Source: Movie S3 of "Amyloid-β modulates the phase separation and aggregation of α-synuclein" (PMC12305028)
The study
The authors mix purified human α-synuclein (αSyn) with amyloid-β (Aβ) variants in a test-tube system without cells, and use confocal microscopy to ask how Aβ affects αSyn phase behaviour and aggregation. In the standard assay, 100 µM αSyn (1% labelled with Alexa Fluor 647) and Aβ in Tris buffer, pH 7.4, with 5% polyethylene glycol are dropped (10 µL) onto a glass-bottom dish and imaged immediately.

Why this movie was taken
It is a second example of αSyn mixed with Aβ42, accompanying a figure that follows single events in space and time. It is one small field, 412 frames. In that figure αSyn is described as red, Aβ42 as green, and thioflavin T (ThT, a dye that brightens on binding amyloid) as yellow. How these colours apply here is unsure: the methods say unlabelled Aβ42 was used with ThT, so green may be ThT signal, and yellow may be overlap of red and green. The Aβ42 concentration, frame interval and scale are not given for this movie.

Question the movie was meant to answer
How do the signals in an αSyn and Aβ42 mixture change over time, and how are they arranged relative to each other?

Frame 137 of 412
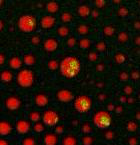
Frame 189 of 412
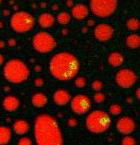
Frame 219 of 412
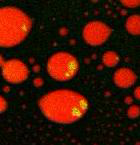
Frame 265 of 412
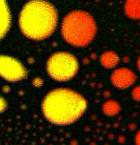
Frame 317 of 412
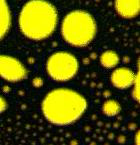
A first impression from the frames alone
Second-channel filling starts on the side opposite the resident clumps, against the clumps being the main seeds. Frames: in the two-clump droplet the clumps sit at the edge facing away from the origin side. At 247-265 the origin-facing body brightens first and the zone beside the clumps remains among the most αSyn-weighted. No halo grows from the clumps. Clump-free droplets closer to the origin turn earlier, and those farther away turn later. Established knowledge: amyloid surfaces can catalyse new nuclei, so ThT-positive Aβ42 clumps in dense αSyn might be expected to seed. Inference: these clumps may be wetted by αSyn but be poor cross-seeds, or the rise may reflect dye or Aβ42 entering from outside. Fluid mixing could also carry short seeds away from the clumps and blur any halo.

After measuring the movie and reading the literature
Amyloid-dye fill starts away from the clumps
In two movies the amyloid-dye glow fills α-synuclein droplets from the left side of the view, with or without amyloid-β clumps inside; in one movie it clearly starts away from the clumps, and a panel without any amyloid-β shows the same order, but whether clumps speed the change could not be tested.

What could not be shown comes first. The claim that Aβ42 clumps do not help the change needs clump-bearing and clump-free droplets of equal size and position. This movie has none, and the nearest comparison went against the claim: the two mid-field clump droplets turned 14-22 frames before the clump-free trend, and just before a clump-free droplet lying nearer the left (254-255 against 257). The claim kept is about where the dye signal starts.

In the two-clump droplet it starts away from the clumps. Between frames 230 and 253 the gain is +37 on the clumps, +61 beside them and up to +95 about 20 pixels away; arrival beside the clumps is 2-4 frames late. The central clump droplet shows this only marginally. Neither has a halo.

The direction is shared. Six of six fitted droplets here fill left-first, two of them weakly, and separate droplets turn in left-to-right order (0.36±0.03 frames per pixel, n=34, R2 0.78). Position is not everything: tiny droplets at x=89 and 106 turned after larger ones further right.

Movie S2, the Fig. 4 event, also fills left to right (R2 0.80-0.85), and its largest clump gave no faster rise. Yet its earliest zone lies at the height of the upper clump, in what had been an older left droplet, so the paper's reading of that event stays open. Movie S1 has no late fill and cannot test this.

In the paper's Fig. 3A, α-synuclein alone shows bright dye signal on the left and dim on the right at 10 min, as does +20 µM Aβ42; the other two conditions are already mostly filled. So Aβ42 is not needed for the order. Half-times are unchanged by Aβ42. The text cites Movie S3 for fill starting at a single aggregate; our two measured clump droplets do not show it.

The cause is untested. An evaporating drop edge is inference, supported by an earlier movie title, condensates 'at the edge of a drop' (PMC9992821); condensation here is only roughly left to right. One-sided dye entry is not excluded, since ThT is the only readout. Other work finds Aβ fibrils do accelerate α-synuclein aggregation. Figs 1, 5, 6, 7 and most SI images were not opened before calls ran out.

Conclusion: a real origin-side start in one droplet, marginal in another, within a field-wide order in two movies; not evidence that Aβ42 cannot seed.

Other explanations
(a) Clumps set the point of origin (paper: 'usually emanating from where a single Aβ42 aggregate is located'). For: in sm02 the brightest early zone is at the height of the upper clump (frame 259, x=14-17: 167 there, 108 and 55 lower down), and 'usually' allows exceptions. That zone was also the older, already brighter left droplet before fusion (64, against 28 in the partner). Against: sm03 clump droplets, sm02's larger clump, αSyn-alone panel. For sm03: 0.10. For sm02: 0.35, not excluded.
(b) Clumps speed the whole mixed droplet, for example by shed seeds, without a halo. For: droplets 7 and 21 are 14-22 frames early; the clump term in the fit is -11.5±6.0 or -18.2±7.6 frames (droplet 9 misflagged); sm02 lower clump about 0.6 frame early nearby. Against: sm02 largest clump no faster; droplet 6 not ahead; Fig. 3C half-times unchanged. 0.35; can coexist with the main reading.
(c) Aβ42 entering from outside: sm01, taken from methods to be AF488-Aβ42, keeps G/R 0.45-0.50 over frames 260-600, and αSyn alone converts. 0.05.
(d) ThT entering one-sidedly without new amyloid: only one amyloid readout; final G/R still correlates with x (-0.43, range 0.98-1.09). 0.15.
(e) Droplet age: residence onset R2 0.24 against 0.78 for x, but this onset measure is corrupted by fusion. 0.25.
(f) Focus, illumination or clipping: unsaturated increments show the pattern. 0.05.

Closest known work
Nearest opened: PMC9992821 (Dada 2023, passages only): αSyn with PEG and ThT without Aβ; Movie S1 titled condensates forming 'at the edge of a drop'. Same: edge start of condensation. Differs: passages returned describe no ThT order across droplets; its movies and supplement were not seen.
PMC12305028 (source, opened): states single-aggregate origin; no bulk half-time effect of Aβ42.
PMC12395293 (opened, passages): Aβ40 in the same assay; αSyn alone turns ThT-positive; Aβ40 fibril seeds DO accelerate, with no concentration trend. Partly against 'poor seed'.
PMC12519046 (opened, passages): Aβ42 aggregates catalyse αSyn aggregation. Against a general 'poor seed' reading.
PMC10533390 (search opening only): hnRNPA1 amyloid starts at the condensate interface.
PMC8160217, PMC13648271 (search openings only): phase separation in evaporating drops, no amyloid.
Left as new: a left-first ThT order across and inside droplets that does not start at the clumps in Movie S3.

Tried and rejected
First field fit included moving droplets (false crossings at 206-222): R2 0.15, discarded; valid crossings only: 0.78. Droplet 9 was flagged clump-bearing because its body was already bright; by eye no clump, so the clump coefficients are unreliable. sm02 clump detection took in the bright left flank (679 px), so the upper-clump distance test is void and its origin role stays open. 'Aβ42 clumps are poor cross-seeds' rejected: not testable here and partly contradicted. 'Conversion follows present position, not origin' lowered: two droplets, one ambiguous. Conversion of the sm02 wave to µm/s dropped, as scale and timing were read by eye from Fig. 4.

